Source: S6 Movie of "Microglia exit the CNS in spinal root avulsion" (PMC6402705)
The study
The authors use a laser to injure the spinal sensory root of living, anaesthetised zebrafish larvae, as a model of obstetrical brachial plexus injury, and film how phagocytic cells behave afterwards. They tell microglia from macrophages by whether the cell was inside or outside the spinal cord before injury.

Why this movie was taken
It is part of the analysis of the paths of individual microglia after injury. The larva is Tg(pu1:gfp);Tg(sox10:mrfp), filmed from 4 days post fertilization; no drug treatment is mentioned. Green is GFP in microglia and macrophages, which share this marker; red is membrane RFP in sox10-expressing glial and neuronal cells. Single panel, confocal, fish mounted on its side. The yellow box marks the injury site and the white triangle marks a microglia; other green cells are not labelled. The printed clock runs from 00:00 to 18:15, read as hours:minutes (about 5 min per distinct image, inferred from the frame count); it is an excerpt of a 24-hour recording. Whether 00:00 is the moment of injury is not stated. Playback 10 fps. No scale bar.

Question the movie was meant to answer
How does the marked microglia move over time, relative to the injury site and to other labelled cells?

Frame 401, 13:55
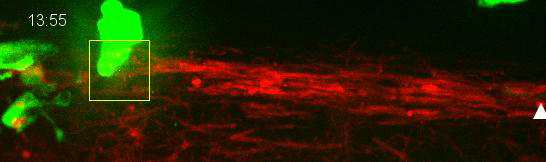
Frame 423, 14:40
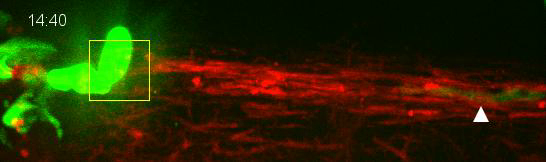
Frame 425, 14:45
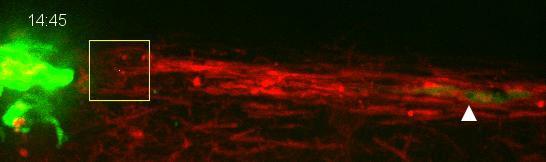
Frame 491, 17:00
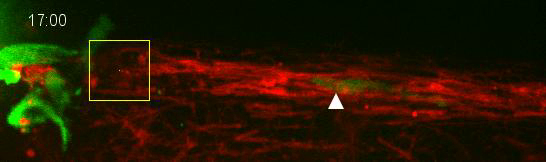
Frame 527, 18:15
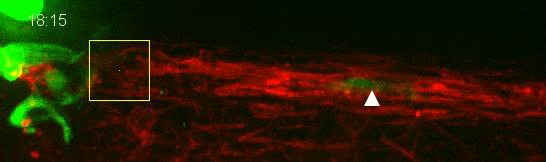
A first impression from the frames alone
A phagocyte pressed against the sox10-positive mass shows round, phagosome-like cavities. The frames show the GFP cell bordering the mass with a round, GFP-poor hole at 15:35 and more than one hole, rimmed by GFP and partly sox10-tinged, at 16:40. By 17:00 the cell has drawn back and the mass is exposed again. A small overlap rim remains where they meet up to 18:15. GFP-excluding round cavities are expected of phagosomes or macropinosomes. Partial uptake that leaves the target in place (nibbling) is my inference. The notes say uptake was never seen, so this is the best candidate for it in the movie.

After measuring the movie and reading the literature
Brief dark holes in a wound-site phagocyte
Round dark holes really do appear in a bright immune cell beside injured nerve tissue, and the clearest one opens into a cup within five minutes, so it may be a gap between folded arms of the cell; swallowing of tissue is not shown.

The test that would settle this, single optical planes, cannot be run on a flattened movie, and one of my own supporting tests came out against me.

After sensory root injury, phagocytes gather at the wound. The first reader saw one pressed against a sox10-positive mass, with round dark holes, and suggested phagosomes and nibbling.

The holes are real. At 15:35 a hole 8-10 pixels wide is rimmed by bright green, and at 16:40 there are two. Across 15:35-16:40 the main one is found closed in 4 of 14 distinct images at nearly the same place, and a second, to the left, in 4 of 14.

What happens next is the best clue. At 16:45 the 16:40 ring is a cup with two arms, open to the right, with red tissue between; by 17:00 the cell has withdrawn. That is one event. I read the ring as a gap between folding lobes, about 50% likely. It is seen for the 16:40 ring only; the earlier rings are assumed to be alike.

I had also argued that the holes sit on a fixed, red-ringed compartment that stays behind. Searching without limits did not bear that out: the darkest core was at the expected place in 4 of 9 images before, 1 of 14 during and 0 of 19 after, and under 2 of 4 holes. I withdraw it. Red in the four main-site holes is not above the rim, but holes at 452, 454 and 488 are redder than theirs. This could be overlap or uptake.

Removal is not seen. Red at the mass does not fall by 18:15. S3 Movie is the same fish carried on: 9 of 9 overlapping images match in order. The mass is still there some hours later, although saturated red would hide a small bite.

True vacuoles remain a serious rival, about 30% for the main holes and about even for the left-hand hole, which recurs in 18 of 99 images of S3. S9 also has holes, in 31 of 64 images, many of them plainly gaps between lobes.

The source paper already reports, pictures and counts vacuoles in macrophages, without sox10 debris. Its figure for this movie's analysis, S16, resolves no such holes. Cups in the zebrafish cord (PMC4553390) and nibbling in Xenopus (PMC7963485) are published. What remains is one ring that opens and lets go: a small addition, with cause and mechanism untested.

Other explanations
A. True GFP-excluding vacuole or phagosome: about 30% for the main holes, about even for the small left-hand hole. For: round, rimmed; the paper reports and pictures such vacuoles in macrophages; in S3 a mostly red-poor hole recurs at one left-hand place in 18 of 99 images. Against for the main hole: it opens into a cup (1 of 1 followed). B. Partial uptake (nibbling) or aborted phagocytic cup: about 12%. For: cup shape; red-rich holes at 452, 454 and 488. Against: no red fragment was followed leaving with the cell (seen by eye, not tracked); no fall in red mass. C. Overlap of two phagocytes at different depths: about 7%; several green objects lie at the left edge and flattened images cannot exclude it. D. Compression or saturation artefact: about 1%; depths 31-96 grey levels in an ordered sequence. Blocky red does weaken every red-in-hole comparison.

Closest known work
PMC6402705 (source, opened): macrophage vacuoles at the injury without sox10 debris; same kind of round hole; differs only in that no hole is followed to its opening. PMC4553390 (opened): zebrafish spinal microglia form phagocytic cups and a 10 um phagosome-like structure around an ablated neuron, resolved by 3D rendering; same cup shape, but theirs ends in ingestion. PMC7963485 (opened): direct trogocytosis of axons by Xenopus microglia; no transfer is shown here. PMC5964317 and PMC9674339: abstracts only. What is left as new: one ring that opens and lets go without visible loss of the mass.

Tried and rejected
Noise or compression as the cause of the holes (rejected by depth and ordered sequence). Fixed red-ringed compartment under every hole: proposed from a constrained search, not upheld without the constraint, so withdrawn. 'No red excess in the holes' as a general statement: withdrawn; it holds only for the 4 main-site holes. Shrinkage of the mass: none found, but the measure is coarse. S3 as an independent repeat: rejected; S3 images from frame 1 to 20 pair in order with S6 frames 507 to 526 at scale 1.0 and a fixed offset in 9 of 9 distinct images. S9 holes as proof of vacuoles: rejected, since many are gaps between lobes; S9 does show that the detector works. Size in microns: not attempted, no scale bar.

